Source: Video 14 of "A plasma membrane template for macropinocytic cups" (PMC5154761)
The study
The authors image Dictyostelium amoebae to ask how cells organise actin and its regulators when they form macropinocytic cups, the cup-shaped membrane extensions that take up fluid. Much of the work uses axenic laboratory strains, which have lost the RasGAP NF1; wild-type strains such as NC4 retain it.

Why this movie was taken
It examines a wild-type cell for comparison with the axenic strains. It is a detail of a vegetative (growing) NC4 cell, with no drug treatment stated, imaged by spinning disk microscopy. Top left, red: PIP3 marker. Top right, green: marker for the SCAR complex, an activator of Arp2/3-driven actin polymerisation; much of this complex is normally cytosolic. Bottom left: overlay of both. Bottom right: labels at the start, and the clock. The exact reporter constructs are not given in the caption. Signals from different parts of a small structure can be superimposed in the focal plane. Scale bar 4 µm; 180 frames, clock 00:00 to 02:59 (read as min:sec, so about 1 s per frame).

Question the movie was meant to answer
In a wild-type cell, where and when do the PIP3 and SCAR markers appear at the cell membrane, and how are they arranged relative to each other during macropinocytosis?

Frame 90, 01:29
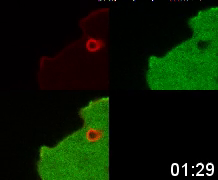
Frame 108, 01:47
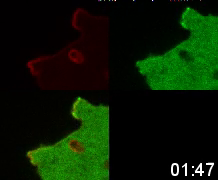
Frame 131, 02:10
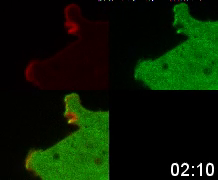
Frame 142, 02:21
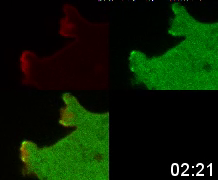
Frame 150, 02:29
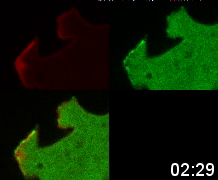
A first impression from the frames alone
A possible SCAR ring around a PIP3 centre, seen nearly face-on in a very small protrusion. Seen: at 01:52 (frame 113) the left tip is a small bulb whose outline is rich in SCAR around a PIP3-rich centre. At 01:47 it was a notched end, and by 01:57 a flat face lined by PIP3. The notes skip this moment and say the plane shows lips, not a whole ring. Established: in axenic strains SCAR surrounds PIP3 patches. Inference: the plane may have cut across a tiny cup, giving a ring view of the arrangement in wild type at a scale near 1 µm. The fast change to a flat face suggests that such a ring can open out or collapse within seconds. Alternatives: a bulb tip with SCAR at its edge over a tilted PIP3 membrane, or a tiny closed hollow.

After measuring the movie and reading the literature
Brief SCAR outline around a PIP3 spot
In one frame of one wild-type amoeba, the tip of a small bulge shows the actin activator SCAR brighter around most of its outline than in its PIP3-rich middle, which fits, but does not prove, a tilted view of the SCAR-around-PIP3 arrangement the authors already report for these cells.

What cannot be settled comes first: whether SCAR forms a closed ring needs a volume of the bulb, and this movie is a single plane. The whole case is one bulb in one frame of one wild-type cell.

At 01:52 (frame 113) the left lobe ends in a bulb about 1 µm across. The first reader saw SCAR around its outline and PIP3 in its middle, and the pixels largely agree. SCAR dips to 0.78 of the cytosolic level in one central pixel and reaches 1.14-1.39 along most of the outline, but only 0.96-1.02 on part of the outward side. PIP3 is highest inside. The reader's refutation, SCAR no higher at the outline than in cytoplasm, fails for most but not all of the outline.

Much speaks against a stronger claim. The pattern is absent in the frames on either side. An earlier version of the detector missed the bulb, and the later one was chosen after seeing it. A solid SCAR-rich tip with ordinary noise matched contrast and rim in 3.0-4.5% of simulations, though never all three criteria in 400. If tilt alone revealed such outlines, other broad PIP3 faces should show them; only 3 of 97 non-hollow blobs, from 74 frames, had a comparably SCAR-rich rim. Those blobs are mixed in kind and repeat the same structures, so this weakens the reading without excluding it.

In favour, the PIP3 band widens from about 4.1 to 6.1 px at frames 112-114 and narrows again while its peak climbs from 76 to 183, and a flat PIP3 face with SCAR at its lower corner follows. A growing patch that tilts and turns side-on would give this (inference, about 45%). Reorientation explains the change without a ring opening or collapsing, which was not tested. Separate lip puncta over blurred membrane remain a serious rival: the caption warns that top and bottom of small cups overlap. Noise and a hidden hollow are less likely.

The biology is already in the source paper. It states that NC4 cups keep a central PIP3 patch surrounded by a SCAR ring, Figure 7J shows SCAR at both ends of a small NC4 patch, and Figures 2, 3 and 4 establish the arrangement in Ax2. The nearest later paper, PMC7614961, follows Scar/WAVE rings from the origin of PIP3 domains, but its wild-type-like DdB data used PIP3 and F-actin. What remains new is one ambiguous view.

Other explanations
1. Superposition (about 30%): SCAR at separate lip spots and along the near side, over blurred PIP3 membrane, with no continuous ring. For: SCAR sits in separate spots in 108-112 and 114-117; Video 14's caption warns that top and bottom of small cups overlap in the focal plane. Against: two simple puncta layouts gave 0 of 400 matches each, but only one layout of each was tried.
2. Noise or compression denting a solid SCAR-rich tip (about 15%): for, one frame, one pixel-scale dip about 2.4 cytosol SD deep against SD 11.1, and 3.0-4.5% of simulated solid tips matched contrast and rim, for a frame picked from 179; against, 0 of 400 matched all three criteria. Compression was not modelled.
3. A tiny vesicle or hollow excluding green (about 10%): for, small dark dips without PIP3 are common near the edge; against, PIP3 is a filled maximum with no resolved red ring, and the dip does not persist in 112 or 114. A hollow below resolution is not excluded.

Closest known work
Nearest: PMC5154761 (source, opened): same arrangement stated for NC4; Figure 7J shows two puncta in section rather than a face-on outline. PMC7614961 (opened): Scar/WAVE rings around PIP3 domains from earliest origin to closure, in 3D; in non-axenic DdB, smaller PIP3 domains were imaged with PIP3/F-actin, not Scar. PMC7616836 (opened): review of the same ring model. PMC6304742 (not opened, abstract only). What is left as new is at most one ambiguous face-on view in one NC4 frame. Three searches (titles and abstracts) found no resolved 3D SCAR ring in NC4.

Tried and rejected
First ring score (radii 2.5-4.5 px, sigma 0.7) chose the neck rather than the bulb and did not separate 113 from 120. A smaller-radius score was then chosen after seeing the frame, so '1 of 179' is descriptive, not a significance test. Edge-based channel registration is biased by PIP3 rims; a macropinosome comparison gave about 1 px. A suspected channel time lag was dropped, as Methods give two cameras. Asking whether broad PIP3 blobs in general show a SCAR rim gave a mostly negative answer, and the favoured reading was lowered from 60% to 45%.

